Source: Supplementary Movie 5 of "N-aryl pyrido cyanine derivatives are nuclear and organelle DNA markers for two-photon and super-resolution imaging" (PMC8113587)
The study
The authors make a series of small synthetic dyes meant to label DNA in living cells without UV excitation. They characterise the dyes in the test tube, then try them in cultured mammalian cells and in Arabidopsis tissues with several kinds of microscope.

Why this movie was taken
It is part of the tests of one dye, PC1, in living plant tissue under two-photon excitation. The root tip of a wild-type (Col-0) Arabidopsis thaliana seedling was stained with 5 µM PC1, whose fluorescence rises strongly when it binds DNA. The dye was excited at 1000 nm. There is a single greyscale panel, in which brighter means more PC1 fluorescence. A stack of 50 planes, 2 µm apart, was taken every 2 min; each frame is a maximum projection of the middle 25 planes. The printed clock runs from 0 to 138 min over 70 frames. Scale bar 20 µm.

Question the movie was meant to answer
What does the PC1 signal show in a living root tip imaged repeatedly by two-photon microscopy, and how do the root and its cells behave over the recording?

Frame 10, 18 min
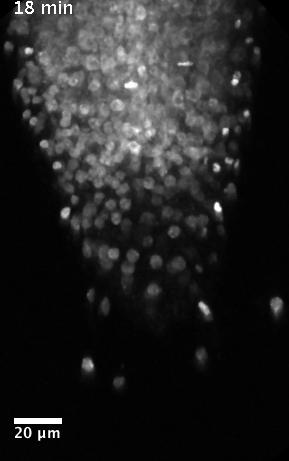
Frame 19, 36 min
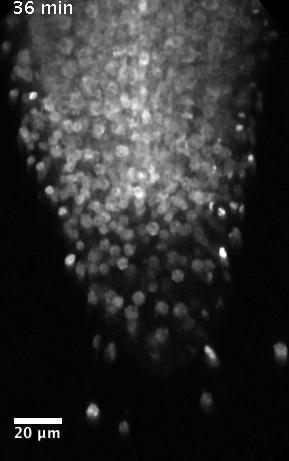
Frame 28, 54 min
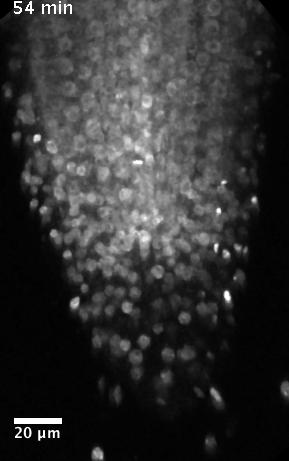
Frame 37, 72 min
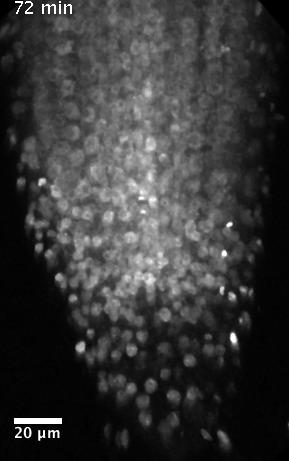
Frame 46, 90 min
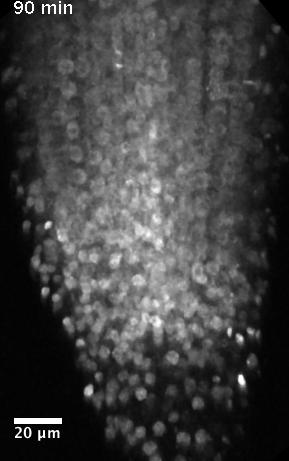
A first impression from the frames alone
No recorded mitosis began in a cell that had been in view for more than about an hour; most late divisions are in newly arrived cells. Seen: tissue moves through the field at about 1 µm/min. Tracing each mitotic cell back at that speed, the fourth, fifth and sixth cells and the right-flank pair began condensing only about 10-25 min after entering at the shootward edge. The third and seventh had been in view about 45-55 min. The cells in view from the start gave three mitoses (splits at 20, 26 and 62 min), about 25-36 µm shootward of the bright cluster near the probable stem cell niche. They gave none later, although that zone stayed in view almost to the end. My notes' phrase 'still dividing after 100 min of scanning' is therefore true of the root but not of the individual cells. Inference: accumulated light or dye dose may delay G2/M entry through a DNA damage checkpoint, while cells already committed finish at normal speed. This would fit the unchanged metaphase length, since a G2 block need not lengthen metaphase. Rivals: very small counts, haze hiding plates near the axis, a naturally higher division rate farther shootward, or a scanned area larger than the displayed crop.

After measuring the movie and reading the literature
One division breaks the proposed one-hour limit
None of ten root cells seen dividing began after more than about 51 minutes on screen, but the laser scanned beyond the screen and one cell began after roughly 80-90 minutes of scanning; fewer long-scanned cells divided than expected, for reasons this single movie cannot settle.

A growing root pushes its tip through a fixed field, so cells near the tip stay in view longest while new tissue enters from the shootward side. The first reader proposed that cells in view for more than an hour do not start mitosis, perhaps because of light or dye. The tests that could show a cause (unscanned stained roots, scanned reporter roots, damage reporters) cannot be run here.

The on-screen pattern is real. Tissue moves about 1.0 µm/min. I found ten mitoses, with onsets from 4 to 104 min. None of ten began after more than an hour on display; the longest was 51 min, against 4.1-4.6 expected above an hour.

Display time is not scan time. Straight static black edges cut three corners of the panel, showing that it is a rotated crop. The reconstructed field is about 513 pixels across and its corner lies 47 µm above the displayed top. Fig. 2e and Movie 4 also show oblique roots in wider fields. Corrected, one of ten mitoses firmly began after more than an hour: 70-96 min across assumptions, 84-89 min when its own tissue is tracked back. It aligned, split and formed daughters. A second is borderline at about 56-63 min. The strict limit is therefore false, by the reader's own refutation condition.

The deficit, however, survives. Above an hour of scanning there are two of ten onsets, against 5.5-6.0 expected (P 0.012-0.026). It appears at every threshold from 40 to 80 min. More than 48 µm from the bright cluster, presumed to mark the stem cell niche, it is P 0.008 at 40 min, 0.048 at 50 and not significant at 60-80 (0.11-0.25); it is 0.036 at 60 if the borderline cell is placed below the hour. These tests are post hoc, on one root.

Position may contribute: division is slow next to the quiescent centre, over about four cells. Dim plates there are mostly lost in haze, but bright ones are mostly recovered, and visibility weighting barely changes the expectation. Three early divisions near the cluster followed by 90 silent minutes remain unexplained (P 0.042), and a root-wide late fall is only weakly supported.

Dye cannot sort cells by field entry, because the whole root is stained (inference). Light remains possible but untested. SiR-Hoechst reduces mitotic entry in human cells with normal mitosis length, so normal-looking mitoses do not prove harmlessness. The paper reports no root phototoxicity and shows one division.

Verdict: the one-hour limit is an artefact of the crop; a weaker deficit remains, cause unknown.

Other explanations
1. Cumulative light lowers G2/M entry: about 15%. For: deficit at all thresholds; SiR-Hoechst lowers mitotic entry with normal mitosis length (PMC5962532), though there lowering laser intensity did not help. Against: one onset after about 70-96 min of scanning; no control, no damage reporter.

2. Root-wide fall in division late in the recording, independent of individual exposure: about 15%. For: 0 of 10 onsets in the last 34 min (P 0.059; 0.052 for tissue displayed under 60 min). Against: P 0.193 for tissue scanned under 60 min.

3. Slow division near the niche: likely contributor, cannot explain the far zone.

4. Haze: contributes for dim plates only.

5. Chance: not excluded; ten events, one root, threshold chosen after seeing the data.

6. Dye dose: unlikely to sort cells by field entry, since the whole root is stained (inference).

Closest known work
Nearest: PMC5962532 (opened): SiR-Hoechst reduces mitotic entry in human cells without changing mitosis length. Same: the pattern proposed here for a live DNA dye. Differs: human cells, hundreds of cells with controls, strongest after 4 h or more, not rescued by lower laser intensity. Left as new: only an uncontrolled deficit in one plant root.

PMC6446972 (opened): division intervals in the root meristem; slow initials, steep rise over about four cells, then nearly uniform; mitoses fell slightly from 5 to 4 early in imaging, then stabilised. Same: position lowers division near the niche. Differs: one-photon reporters, about 10 min between scans.

PMC4128758 (opened): multiphoton perturbation of fly embryos above a threshold imaging rate rather than a simple dose. Differs: organism and endpoint.

Abstracts only, not opened: PMC10509460 (SiR-DNA, light-dependent segregation errors), PMC12238086 (SOG1 and DNA damage in roots), PMC5498147 (root-tip tracking).

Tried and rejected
A simple bright-spot tracker was swamped by interphase and peripheral nuclei and replaced by a stabilised transient detector. Seven strip candidates (frames 12, 37, 53, 55, 60, 65, 68) were not mitoses. My first reading, that the deficit is mostly cropping, was dropped: correcting for the crop breaks the strict limit but leaves the deficit. Haze as sole cause was rejected for bright plates. A root-wide late stop is only weakly supported. Mitoses outside the middle 25 planes or above the crop, and scanning before time zero, cannot be seen.

